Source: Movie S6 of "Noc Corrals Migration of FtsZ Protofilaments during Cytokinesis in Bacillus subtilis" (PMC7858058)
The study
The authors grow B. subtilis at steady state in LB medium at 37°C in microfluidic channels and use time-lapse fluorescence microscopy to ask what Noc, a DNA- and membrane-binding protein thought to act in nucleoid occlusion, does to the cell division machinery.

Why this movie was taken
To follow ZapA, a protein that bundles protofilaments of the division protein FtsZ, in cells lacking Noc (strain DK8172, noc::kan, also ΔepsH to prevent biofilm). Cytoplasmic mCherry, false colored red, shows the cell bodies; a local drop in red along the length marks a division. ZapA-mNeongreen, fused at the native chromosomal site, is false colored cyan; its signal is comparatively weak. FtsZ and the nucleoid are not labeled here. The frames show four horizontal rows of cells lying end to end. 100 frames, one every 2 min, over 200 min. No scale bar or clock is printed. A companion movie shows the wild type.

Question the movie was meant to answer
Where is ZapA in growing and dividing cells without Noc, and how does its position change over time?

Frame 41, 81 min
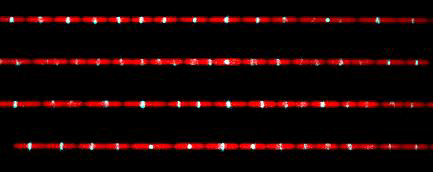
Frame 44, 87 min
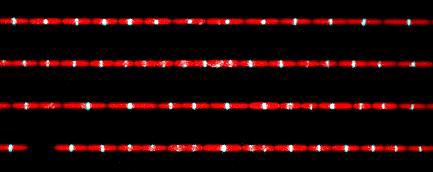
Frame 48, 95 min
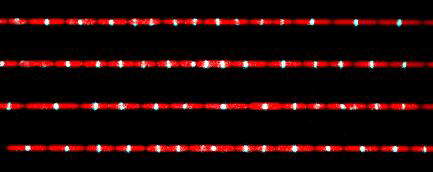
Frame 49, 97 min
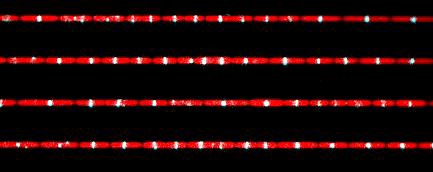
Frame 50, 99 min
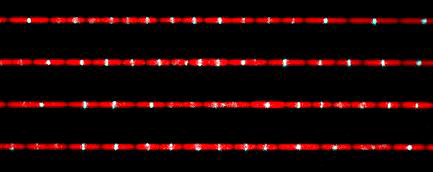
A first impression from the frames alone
A full ZapA ring forms against a finished pole, contracts, and leaves a probable minicell although Min is intact. Seen: after the central ring breaks up at 65-69 min, one new site appears as a band against a finished boundary from about 71 min. It lasts about 25 min, narrows to a dot with flecks toward the cell middle at 99 min, and leaves a very short compartment by about 107-121 min. An mCherry dip lies on the inner side of the dot. Established: Min normally disfavours polar assembly, and polar division gives non-growing minicells. Inference: filaments released without Noc overshot midcell and were captured near the pole, or Min failed locally. The ring followed the usual band, dot and release sequence, so it was probably constriction-competent rather than a passive leftover. It is one event, and no equally lasting subpolar ring was found in the wild-type companion.

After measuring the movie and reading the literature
Polar division rings, with and without Noc
In one bacterium lacking Noc the division ring formed beside a finished end and pinched off a tiny compartment that did not grow for an hour, but similar end-hugging rings also turn up in normal bacteria, so loss of Noc is not needed.

What spoke against the starting idea comes first. The finding was offered as a likely consequence of losing Noc, with no equal in the wild type. Rechecking found equals: one clear subpolar ring in the wild-type ZapA movie and one clear, one probable, in the wild-type FtsZ movie. Clear cases are 1 in 445 ring endings in noc movies and 2 in 602 in wild type. There is no sign that Noc loss matters.

The event itself is real. Min proteins normally keep division machinery from firing beside a finished end. In one noc cell, as the parent's central ring breaks up at 68-70 min, a new band appears 2-4 px from a boundary about one generation old, whose own ring had gone by 40-44 min. It keeps that distance while other sites drift apart with growth. Its width holds until 88 min, then falls from about 1.9 to 1.1 px by 104 min, with signal roughly halving. Flecks then appear toward the cell middle and mature into an ordinary ring, one round late. The polar compartment left behind has an mCherry dip on each side. From 130 to 188 min it stays 6-8 px long while the row doubles in about 28 min and its neighbours divide. In minD mutants filmed the same way, minicells likewise neither elongate nor divide. So it behaves as a minicell; lack of DNA and a complete septum are inferred, since neither was labelled.

The wild-type ZapA case follows the same order: band beside a pole, thinning to a dot, flecks toward midcell. The wild-type FtsZ case forms at frame 9 and narrows by frame 19. All were washed out of view before a minicell could be seen, so the minicell was followed in one event of three clear ones. Counts are lower bounds, because only the best-supported tracks were viewed.

The best reading is a rare polar division that needs neither loss of Noc nor a min mutation. Whether Min failed locally, or the new ring was built from the old one, was not tested.

The source paper does not mention minicells or subpolar rings, and its histograms show no extra near-pole FtsZ in noc. Its ZapA kymograph, Fig. S3, could not be opened. Polar rings and minicells are well described for min mutants, and low minicell backgrounds are reported. What remains is a well-resolved single example, of modest interest.

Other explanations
1. Noc loss causes overshoot and polar capture (first reader). For: the S6 focus appears as the parent ring breaks up 8 px away. Against: like rings in wild type S5 and S1; the authors report ZapA does not travel with escaped FtsZ. 0.07.
2. Passive leftover of the old polar ring. Against: that ring broke up at 40-44 min, the pole was clear until 68 min, and a new dip forms on the inner side. 0.03.
3. Very short viable cell or dead fragment. Against: no elongation for 30 frames, yet mCherry and ZapA are kept. 0.04.
4. Display or drift artefact. Loose thresholds give many false dip pairs in all ZapA movies, but strict ones leave this as the only track of 30 frames. 0.01.
5. Tagged ZapA as the cause. Against: S1 carries tagged FtsZ instead. A general effect of tagging division proteins is not excluded.

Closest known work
Nearest: PMC7078482 (opened in passages), same lab and device, minD mutant: polar FtsZ rings persist and give minicells that neither elongate nor divide. Same: polar ring, arrested minicell. Differs: minD, frequent, FtsZ.
PMC2844427 (opened in passages): Min prevents re-use of the divisome beside a completed septum; a near-functional MinJ-CFP strain has minicells at 3% or less, and FtsA lies at 20% of wild-type poles.
PMC3310732 (opened in passages): polar Z rings in noc minCD cells; 1.6% polar Z rings and occasional minicells in wild type overproducing FtsZ.
PMC6147132 (search opening only): many bacteria make minicells.
Left as new: a single lineage followed from polar ring to a minicell in a min-plus strain, plus two clear wild-type polar rings that narrow. I found no such time course in the passages opened.

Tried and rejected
My first draft said no wild-type counterpart existed; that rested on kymographs and a detector that missed the known S6 ring. Viewing the candidates frame by frame overturned it. The final ring tracker finds the S6 ring but also many partial-support tracks, especially in S1, mostly at 3.3-4.5 px offset; only the best-supported few were viewed, so wild-type counts are lower bounds, and so may be the noc count. Other viewed tracks that I did not count as clear: S6 second row frames 42-51 (8 of 9 detections) and S5 fifth row frames 8-18. Sensitivity for minicells in S5: implanting the S6 minicell profile met the per-frame dip criterion in 76 of 77 trials; this did not test linking over time. Strict dip pairs elsewhere were 10-13 frames long with mid mCherry 0.94 or more; one S2 pair (frames 28-40, 8.0 to 7.7 px) also did not grow, but lies in a dim stretch. The S1 part of a check was cut off in the printout.

